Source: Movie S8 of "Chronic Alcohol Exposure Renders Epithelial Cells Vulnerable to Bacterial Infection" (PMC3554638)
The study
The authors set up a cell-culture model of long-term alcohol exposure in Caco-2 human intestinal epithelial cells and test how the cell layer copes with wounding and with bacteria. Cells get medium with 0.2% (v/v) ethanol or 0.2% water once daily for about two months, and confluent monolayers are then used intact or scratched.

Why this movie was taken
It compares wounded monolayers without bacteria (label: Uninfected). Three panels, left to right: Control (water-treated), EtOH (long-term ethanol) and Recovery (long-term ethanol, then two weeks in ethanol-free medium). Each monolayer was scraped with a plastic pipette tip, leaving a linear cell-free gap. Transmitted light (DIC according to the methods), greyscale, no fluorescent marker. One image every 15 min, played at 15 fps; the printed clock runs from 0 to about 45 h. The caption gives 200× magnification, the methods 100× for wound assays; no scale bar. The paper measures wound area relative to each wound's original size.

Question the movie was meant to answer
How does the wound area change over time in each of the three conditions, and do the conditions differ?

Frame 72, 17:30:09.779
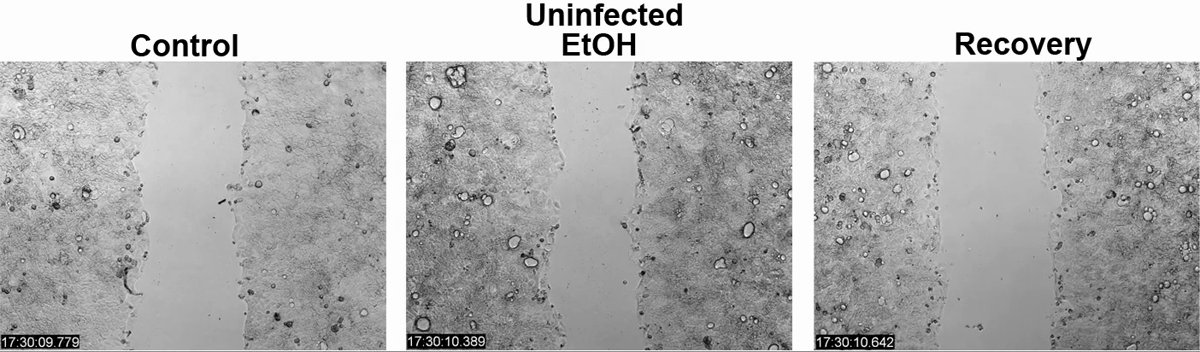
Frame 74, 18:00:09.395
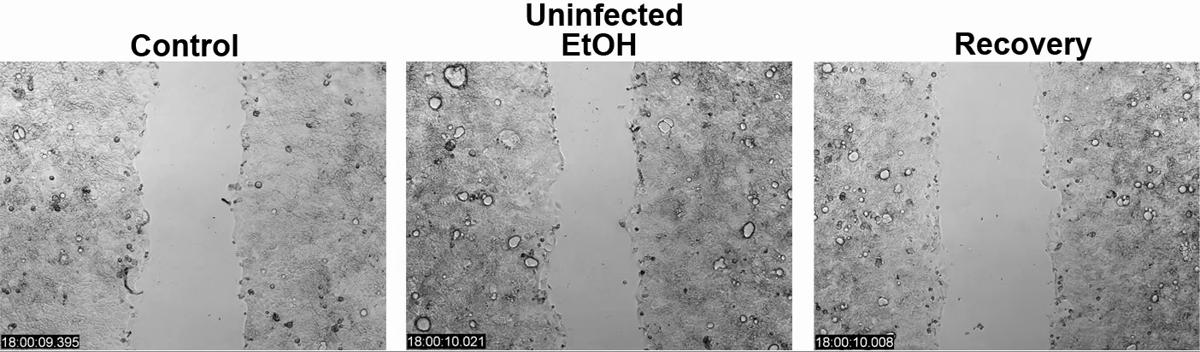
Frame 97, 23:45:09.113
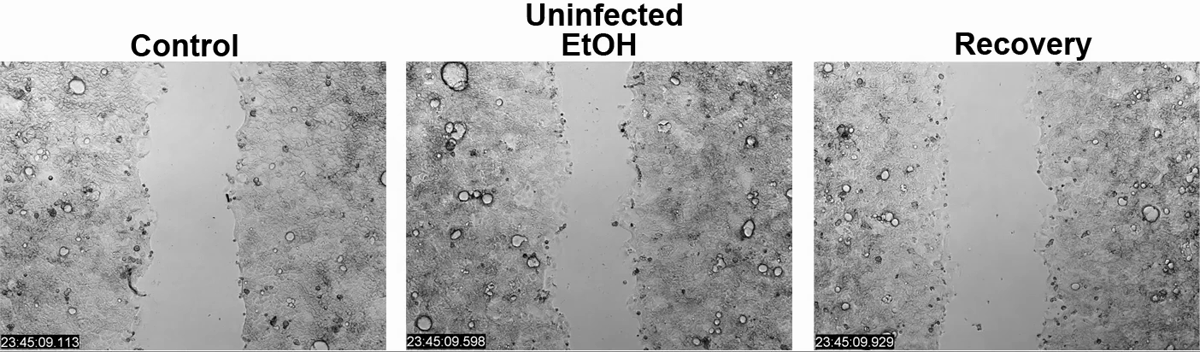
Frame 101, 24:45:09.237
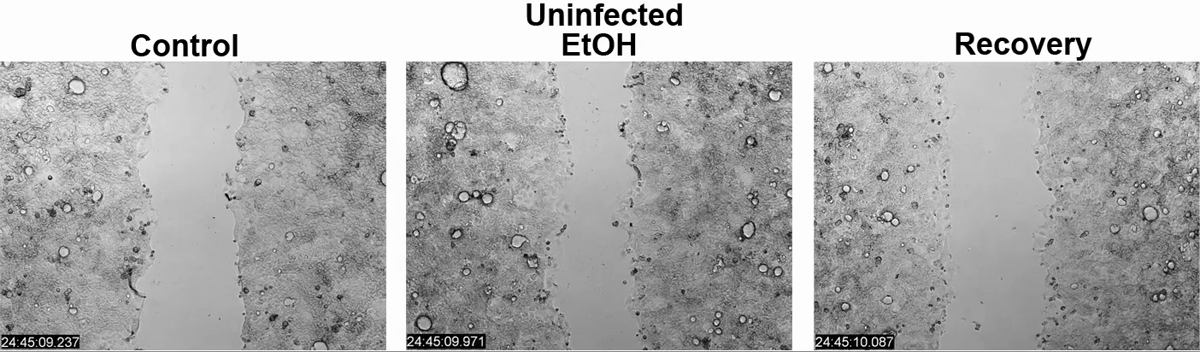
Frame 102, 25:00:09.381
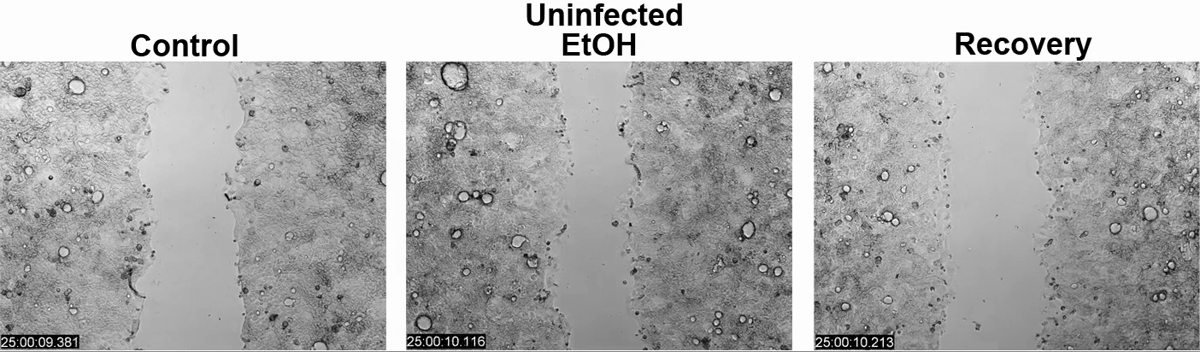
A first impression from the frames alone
The largest EtOH swelling runs two inflation-collapse cycles, and its site ends as a dark, cobblestone-like cell patch. The frames show a many-chambered cluster (57-63), one large body (73-130), a crumpled remnant (140-145), a second smaller rounded body (148-161) and then a collapsed dark patch in which small compact cell outlines appear (171-182). Inference: the second filling is weaker, perhaps because pumping or sealing was partly lost. The compact outlines at the end suggest cells that surrounded or roofed the cavity settled back crowded, which fits a dome better than an intracellular vacuole.

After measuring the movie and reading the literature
One collapsed fluid blister refills smaller, same spot
In a gut cell layer, one of three fluid-filled blisters followed folded down to nothing over about four hours and then refilled at the same place to about a third of its former area, while a dark patch of cells appeared beside it.

What the movie cannot show comes first: there are no sections and no membrane or nuclear labels, so a dome lifted off the dish cannot be told from a cyst, and no roof cell was followed back into the sheet.

Epithelial sheets that pump fluid toward the dish often form fluid-filled domes (established knowledge). The first reader described one swelling in the ethanol panel filling twice and ending as a dark, cobblestone-like patch. Movie S1 shows the same field at higher resolution, so I used it for detail.

The double filling is real at this site. Cell-sized chambers merge into one body around frames 70-74. Its traced area peaks at 1922 px² at frame 128, then folds to a crumpled knot by frame 144, about four hours later. Small chambers reopen inside the knot, and a second body reaches 656 px² at frame 161, about a third of the first. Drift is negligible. It is not a rule: of three swellings followed in this corner, one refilled as a single body, one only re-formed small chambers, and one did not refill.

The ending was misread. The second body shrinks by about a quarter and fades, but its ring is still present in the last frames. The dark patch lies beside it and darkens while it is inflating. This is the strongest local darkening in the strips tested, but its final darkness and texture are ordinary, it spreads outside the old footprint, and neither of the two neighbouring deflated sites shows a clear equivalent. It is weak evidence for a fallen roof.

That the cavity is multicellular is well supported: chambers merge, the wall folds, and Movie S2 shows swellings many cells wide in both control and ethanol panels. One ethanol swelling there vanishes within one 15-minute frame and is followed by a smaller one at an overlapping site. PI signal rises after that loss, but it was as high before the swelling covered the site and falls at the second loss, so death at rupture is not supported. The cause of the smaller refill is untested.

The paper does not mention the swellings in the text searched or read; Figures 1B, 1D and 5A show them without comment. PMC10690596 states that untreated domes slowly swell and shrink, and PMC11769796 that Caco-2 domes fuse. What may be left as new is full deflation with a smaller refill from the same remnant, at one site here. This is a new case of a known kind, and not evidence of an ethanol effect.

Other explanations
1. Single giant vacuolated cell, ~5%. For: smooth bright body with a thick dark rim. Against: ~49 S1 px across beside outlines several px wide, chamber merging, folds, septum, many-cell-wide counterparts in S2.
2. Cyst or fused intercellular lumens in a multilayer, ~25%. For: starts as cell-sized chambers, keeps a septum, closed ring. Against: S2 domes within the sheet mosaic. Sections needed.
3. Patch alone is unrelated overgrowth or the general rise in contrast, ~45%. For: ordinary final darkness and texture, gradual darkening, spread outside the footprint, absent at the lower neighbour and marginal at the left one. Against: strongest local darkening in the strips, beginning within ~1-2 h of collapse.
4. Focus change, ~5%. Against: neighbouring cells stay sharp, the change is local, and the two neighbours follow their own time courses.
5. Two separate neighbouring blisters, ~15%. Against: the second opens inside the crumple (f146-148).
6. Ethanol effect: not supported. S2 control has transient domes too, and there is one field per condition.

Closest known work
Nearest opened: PMC10690596 (passages), AFM of epithelial domes. It states that untreated domes slowly swell and shrink, citing Latorre 2018 and Ishida-Ishihara 2020, and that actomyosin drugs destabilise them. Same: spontaneous volume change of a fluid-filled dome. Left as new: full deflation to a folded remnant and smaller refilling from it in Caco-2, seen at one site here.
PMC11769796 (passages): Caco-2/HT29-MTX domes as a differentiation marker; domes grow, fuse and reflect ion transport. Same: Caco-2 domes, fusion. Differs: nothing on collapse and refill in those passages.
PMC8445475 (search summary only): theory of small lumens coarsening into one cavity; resembles the cluster-to-body stage.
PMC10656516 (search summary only): microlumens under hydraulic stress in adhered vesicles.
Latorre 2018 and Ishida-Ishihara 2020 did not come up and were not opened. From memory, dome collapse and re-forming in kidney and gut lines is long known; a lead, not a test.

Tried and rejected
Patch as a general mark of a deflated site: tested at two more sites, clear at neither (4.8% and 71.6% of random points as dark). Death at rupture in S2: PI rose after the first loss but was as high before, and fell at the second. Patch as the second body's collapsed floor: rejected, the ring persists beside it. First fill-based segmentation leaked; replaced by a polar rim trace, unreliable before ~f66, at f140-147 and at f182. The whole-sheet swelling detector missed the largest bodies, so its counts are not used; it gave 32% of 37 EtOH past sites darker than the sheet's 10th percentile against 14% control and 12.5% recovery, but some outlines still held swellings. The footprint assignment in that call was wrong. Autocorrelation gave no clear cell spacing. The finer texture period of the patch (3.2 vs 3.6-4.6 px) is not relied on: window sizes and compression limit it.

